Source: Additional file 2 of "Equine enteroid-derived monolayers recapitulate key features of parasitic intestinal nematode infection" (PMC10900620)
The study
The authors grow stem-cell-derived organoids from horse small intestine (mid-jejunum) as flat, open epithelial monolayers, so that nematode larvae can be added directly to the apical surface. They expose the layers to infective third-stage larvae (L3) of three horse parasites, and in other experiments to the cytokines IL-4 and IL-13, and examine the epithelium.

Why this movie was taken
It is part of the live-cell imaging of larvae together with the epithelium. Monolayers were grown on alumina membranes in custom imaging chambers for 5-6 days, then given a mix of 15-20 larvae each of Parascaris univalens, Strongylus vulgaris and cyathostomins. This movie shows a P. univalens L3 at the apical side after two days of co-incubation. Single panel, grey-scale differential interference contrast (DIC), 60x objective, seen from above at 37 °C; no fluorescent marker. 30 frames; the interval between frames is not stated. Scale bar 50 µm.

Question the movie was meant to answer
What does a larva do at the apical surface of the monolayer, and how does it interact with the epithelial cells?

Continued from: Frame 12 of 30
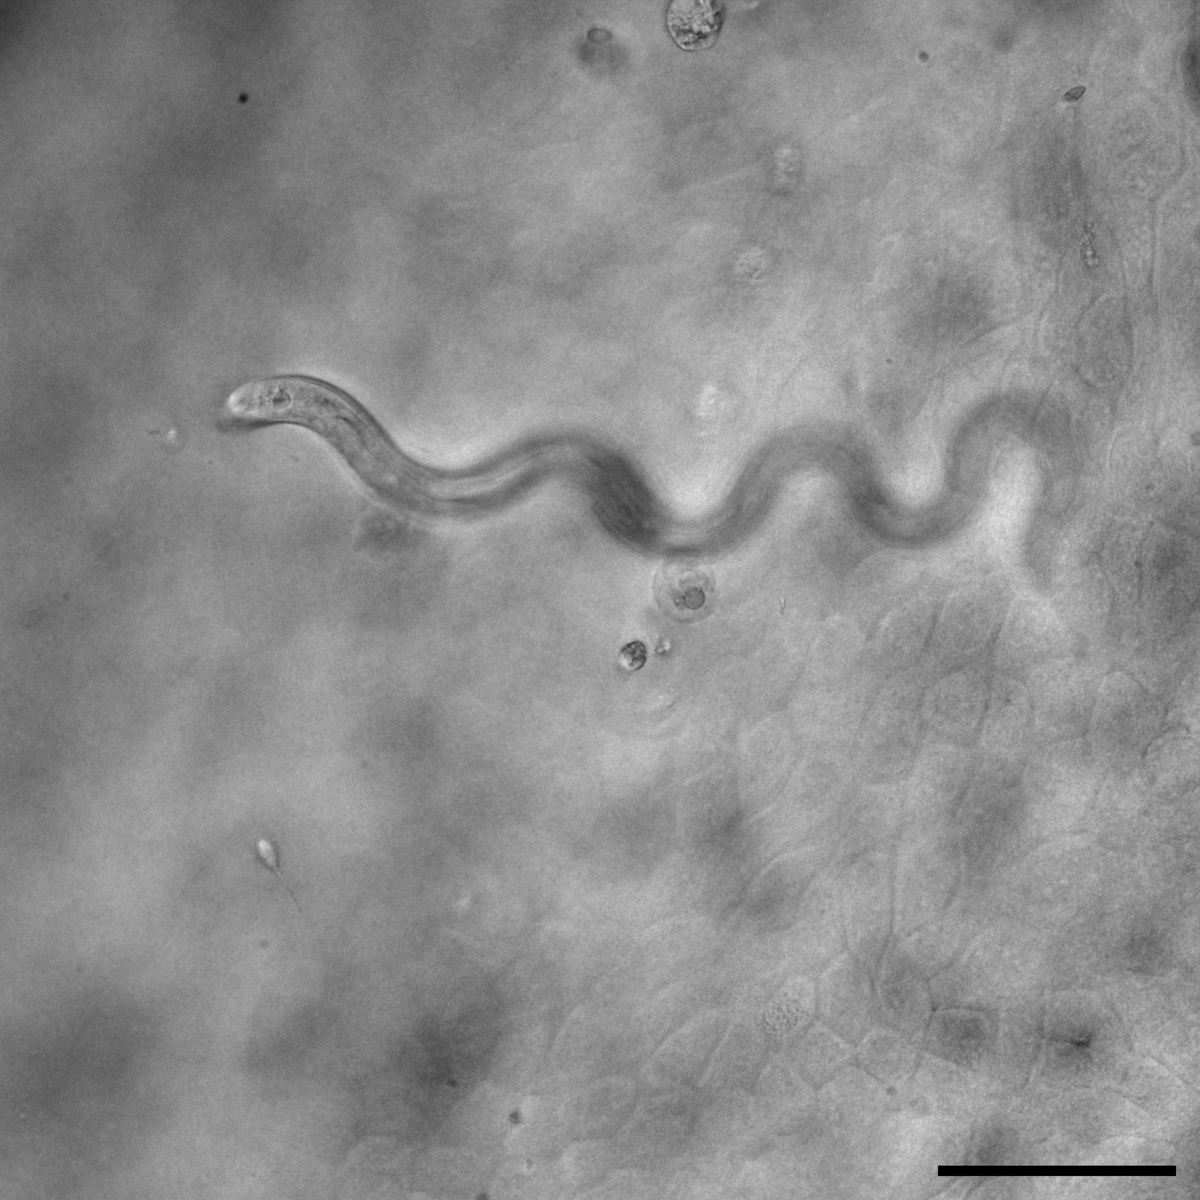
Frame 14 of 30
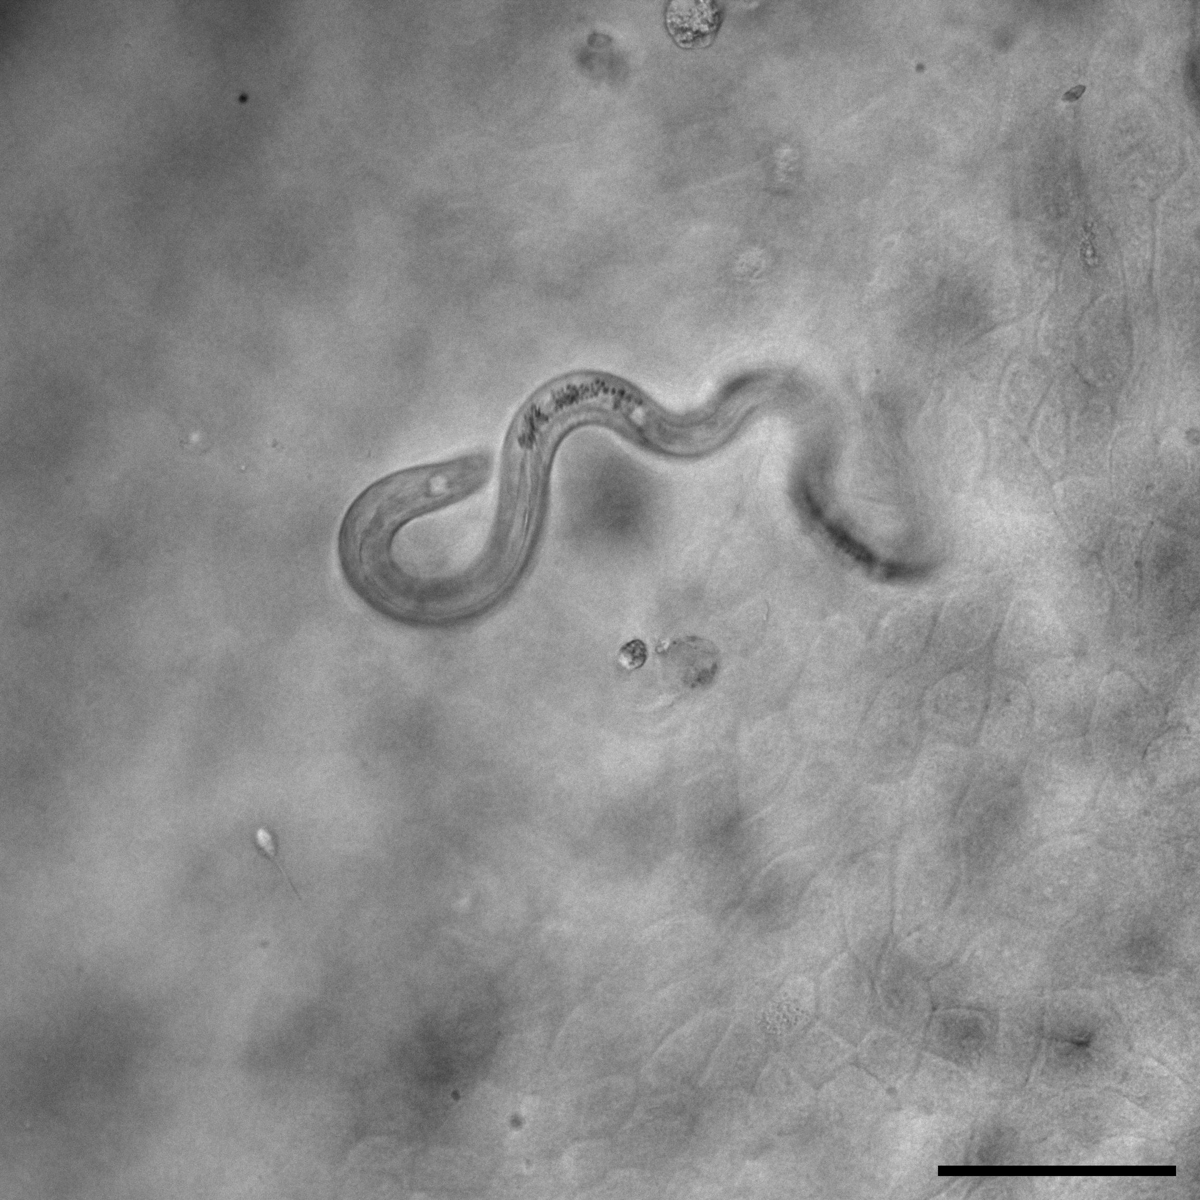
The larva goes from a regular bend train to strong end-curling. The blunt end first curls toward the mid-body, then opens and recurves the opposite way by the current frame. Opposing longitudinal muscles probably took turns shortening, although a roll of the body could reverse the curl too. Rolling is likely: the mid-body comes into sharp focus, with dark granules, probably intestinal stores, along the outer side of a new crest.

The opposite end draws back roughly 25–30 µm from the epithelium, bent and blurred, which weakens my suggestion that it was held somewhere. With both ends free to shift, the worm is regathering itself rather than crawling. The granules start abruptly about 100 µm behind the blunt tip, after a clear stretch, so a long pharynx leading into a store-filled intestine is possible.

The vacuolated cell ends up about 15 µm farther away, its inclusion no longer distinct, then stays there as the larva leaves. It was probably pushed or stirred and turned over. Visible epithelial outlines hold, with no entry.

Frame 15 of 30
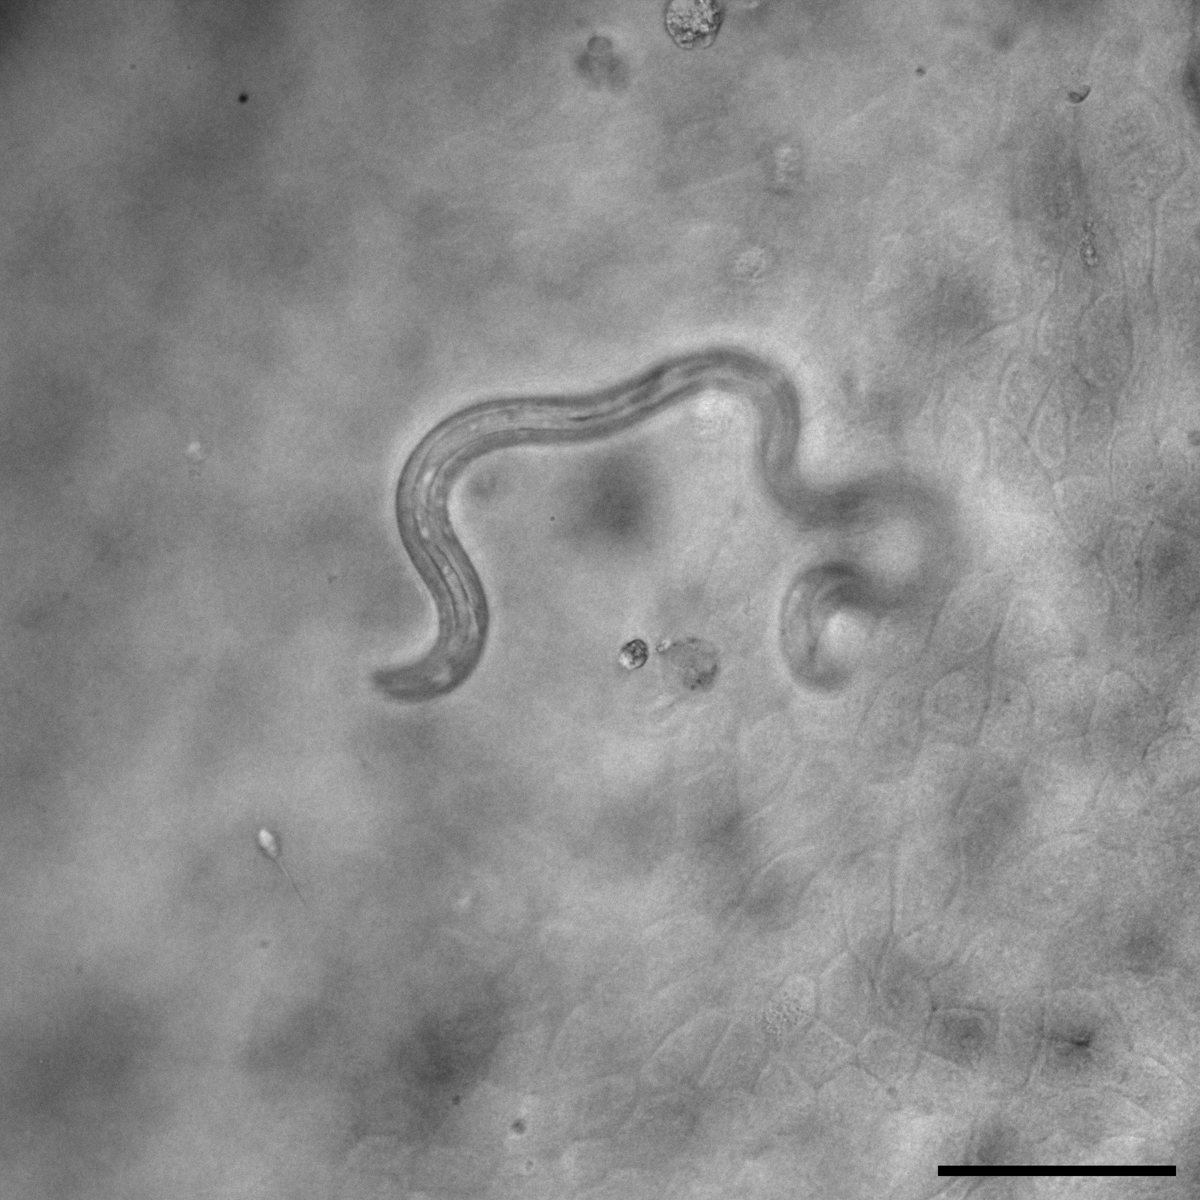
The larva swaps one end-curl for another. The blunt end, curled toward the mid-body, unrolls and swings about 50 µm into an open S with its tip bent outward, while the opposite end draws into a small hook. Longitudinal muscle probably relaxes where the first curl opens and shortens at the other end, with internal pressure helping the body straighten.

The mid-body probably also rolls. Measured back from the blunt end, the stretch that held sharply resolved granules is still in focus, but now shows fine lengthwise lines, perhaps gut lumen or walls. Granules lying on one side would turn above or below the focal plane. The dark blurred spot stays put, so it is separate from the larva and cannot explain those granules.

The hooked end emerges from a blurred loop and sharpens partly, roughly 20 µm from the vacuolated cell, which does not move. Nearby epithelial borders hold, so this looks like flexing above the sheet, with no visible entry. Which end is the head remains unresolved.

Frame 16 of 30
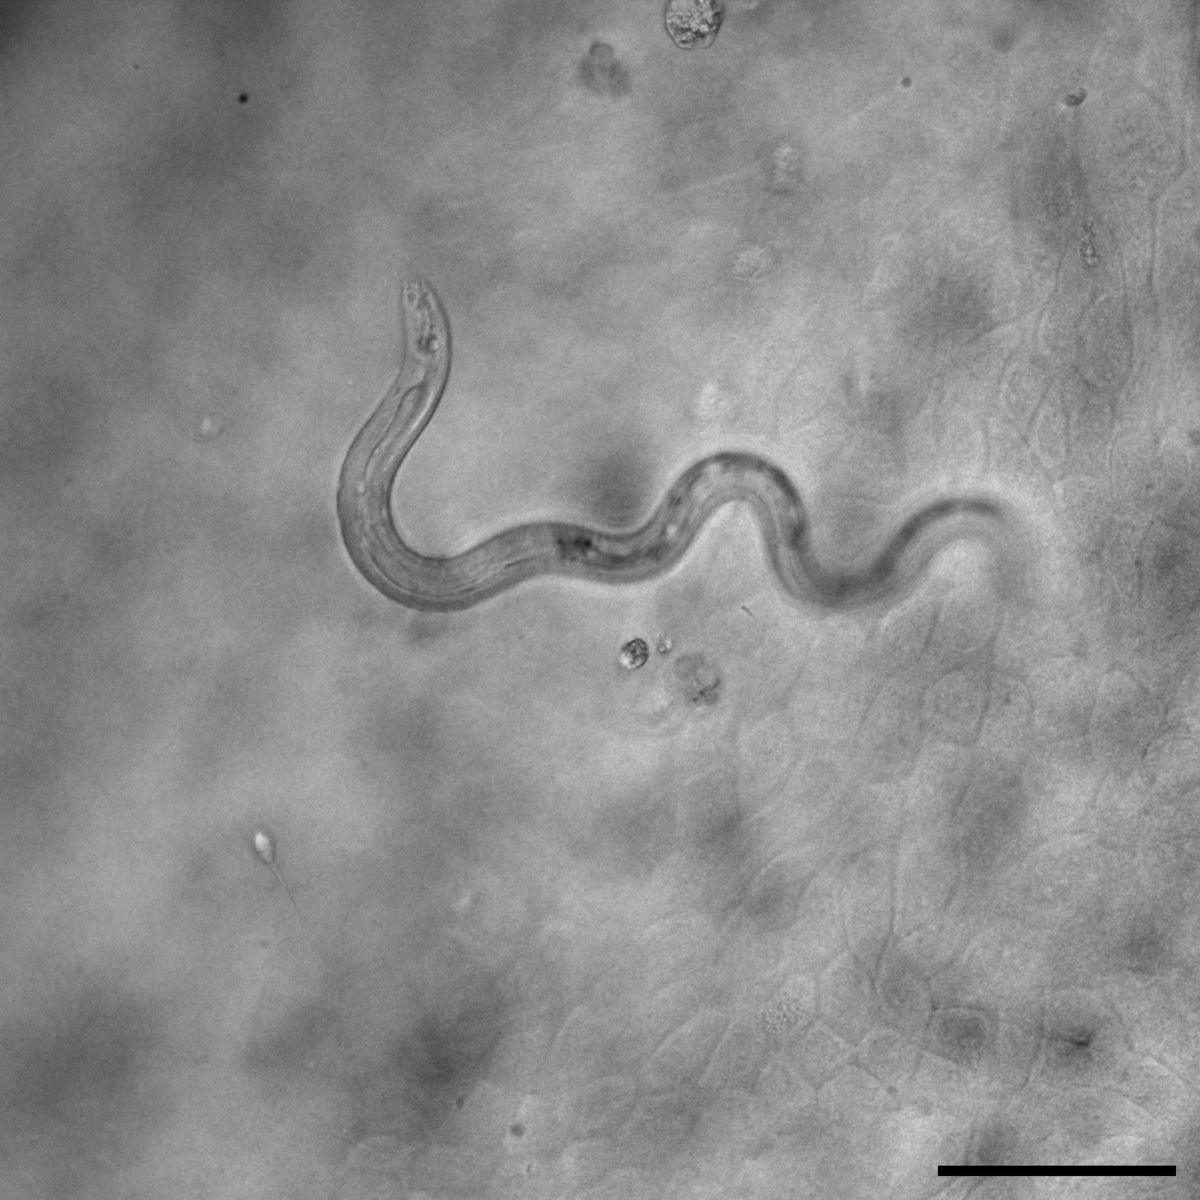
The larva throws its whole body into a new shape: the curl at the blunt end reverses into a broad hook, carrying the tip about 85 µm to the other side, while the opposite hook opens into alternating bends over nearby epithelial cells. Dorsal and ventral muscle probably exchange contraction along the body. The ends spread apart and the mid-body sweeps sideways by roughly 20 µm, so this is again extension and thrashing, not clear forward travel.

Dark granules reappear in about the stretch where they had faded, supporting a roll, though a focus shift could contribute. They begin abruptly about 110 µm from the blunt end, beyond a clear stretch with lengthwise lines, which suits a pharynx–intestine junction and favours this end as the head. An oblique partition about 25 µm from the tip could still be the rectum, so the polarity stays open.

The vacuolated cell shifts only about 4 µm, probably stirred by the passing body. Visible epithelial borders hold beneath the blurred far end, with no entry seen.

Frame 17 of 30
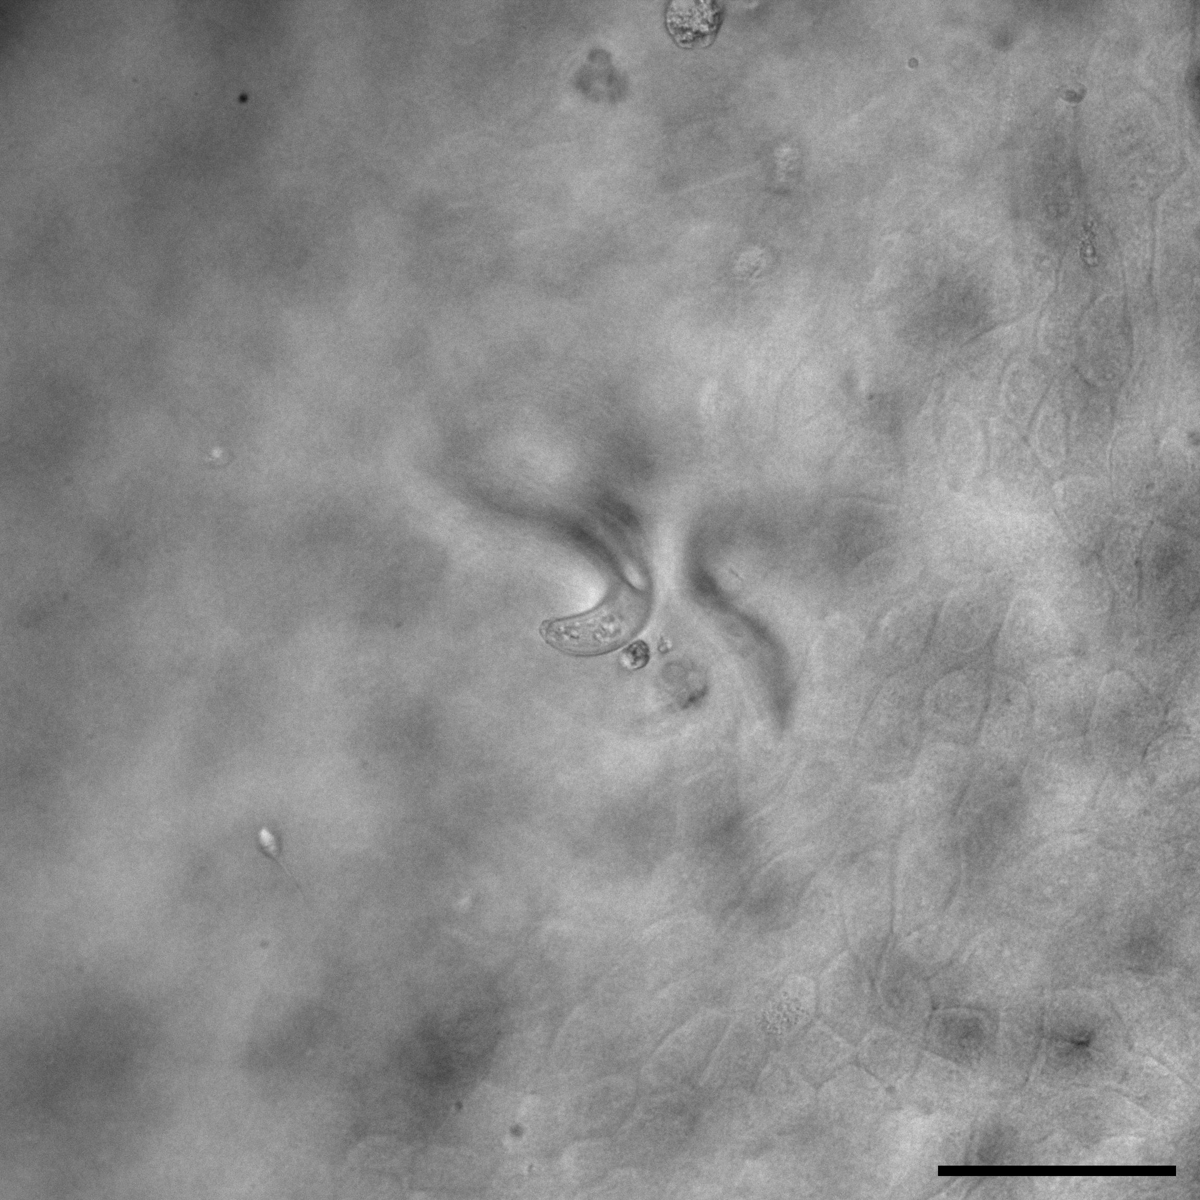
The larva swings much of its body out of the plane of the sheet, leaving one end down at the level of the shed cells. Longitudinal muscle probably shortens strongly along one side while the body rolls, which would lift the middle into an arch. The body fades into blur on both sides, but one short hooked end stays sharp, showing granules and a small nub at its tip. Two bright granular clusters within about 15 µm of the tip, and a clear-sided partition about 25 µm behind it, match the blunt end seen before, so that tip has swept about 80 µm. Head or tail stays uncertain.

The hooked end lies against the small granular body, which does not shift, so that body is probably stuck to the surface or in mucus, or the contact is only apparent. The vacuolated cell moves just 2–3 µm.

The other blurred stretch has pulled back from the epithelial cells it covered, whose borders persist. Arching up into the medium explains the blur better than burrowing, although DIC alone cannot tell up from down.

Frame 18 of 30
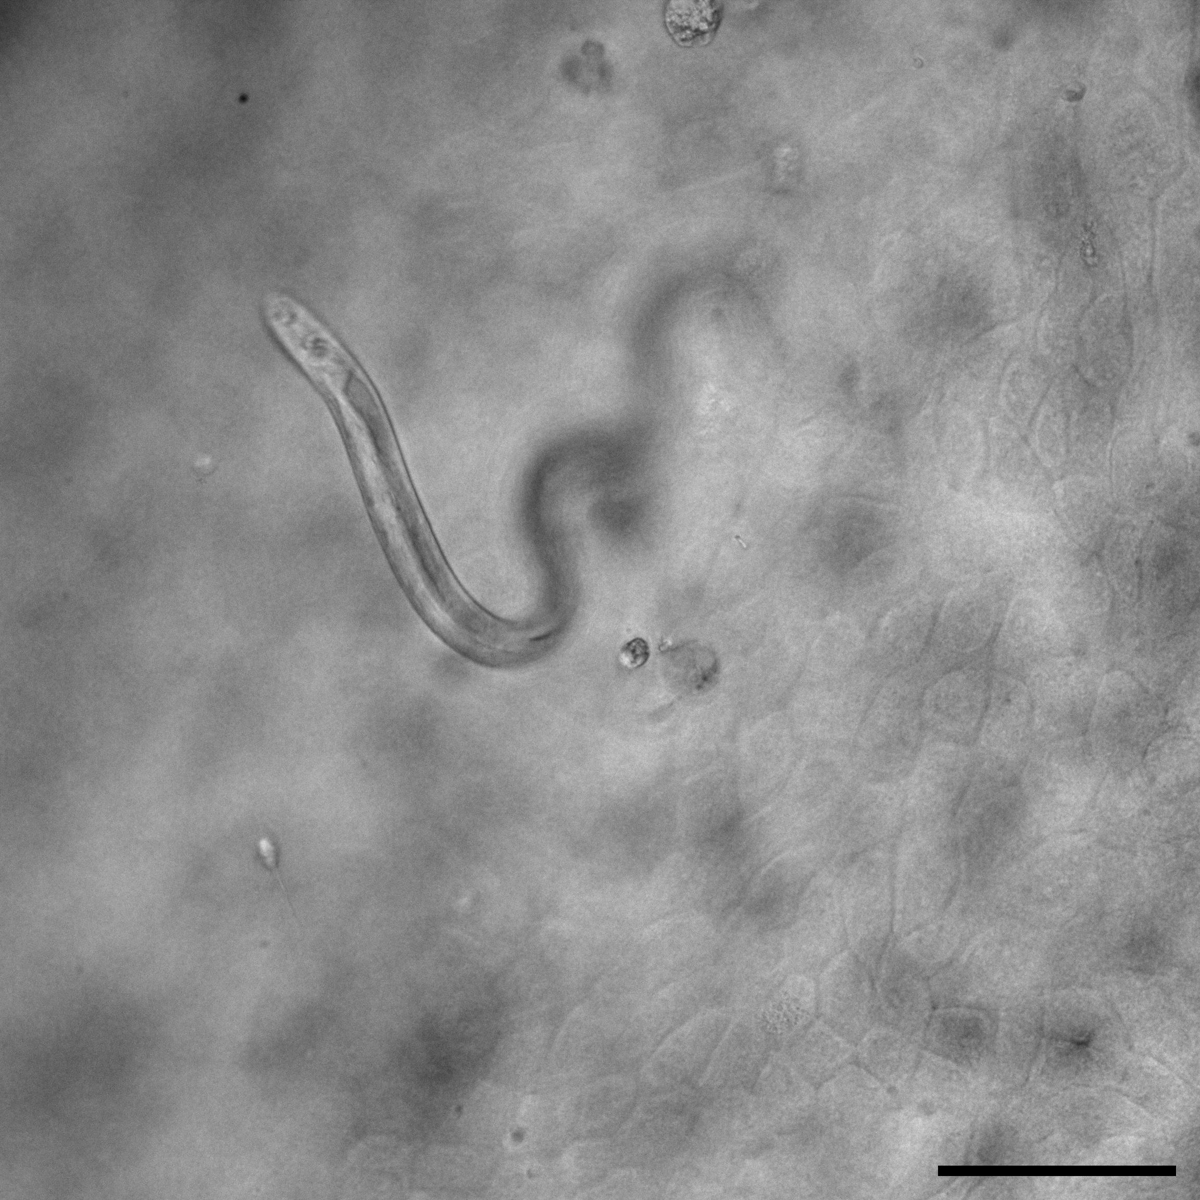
The larva unfurls the end that was hooked against the small granular body, swinging it about 90 µm away into a long, gently curved stretch while the rest of the body bunches into blurred bends. Muscle on the hook's inner side probably relaxes, letting internal pressure and the elastic cuticle straighten it. The opposite stretch has swung away from the epithelial margin, so the worm has reoriented rather than clearly advanced.

The blunt end is sharp again, with granular clusters in front of the oblique partition about 22 µm from its tip, and a clear tube running back from it for roughly 70 µm without dark granules. A long granule-free tube is what a pharynx would look like; in the related *Ascaris suum* L3 the pharynx occupies the front region and the midgut cells behind it hold glycogen and lipid deposits (PMC11735674). That favours head for this end and makes a rectum less likely, though no mouth is resolved.

The small body stays behind, so it was not stuck to the larva. The vacuolated cell shifts about 4 µm, and loose bodies farther off shift 2–3 µm, suggesting stirred medium rather than direct pushing. Visible epithelial borders persist, with no entry.

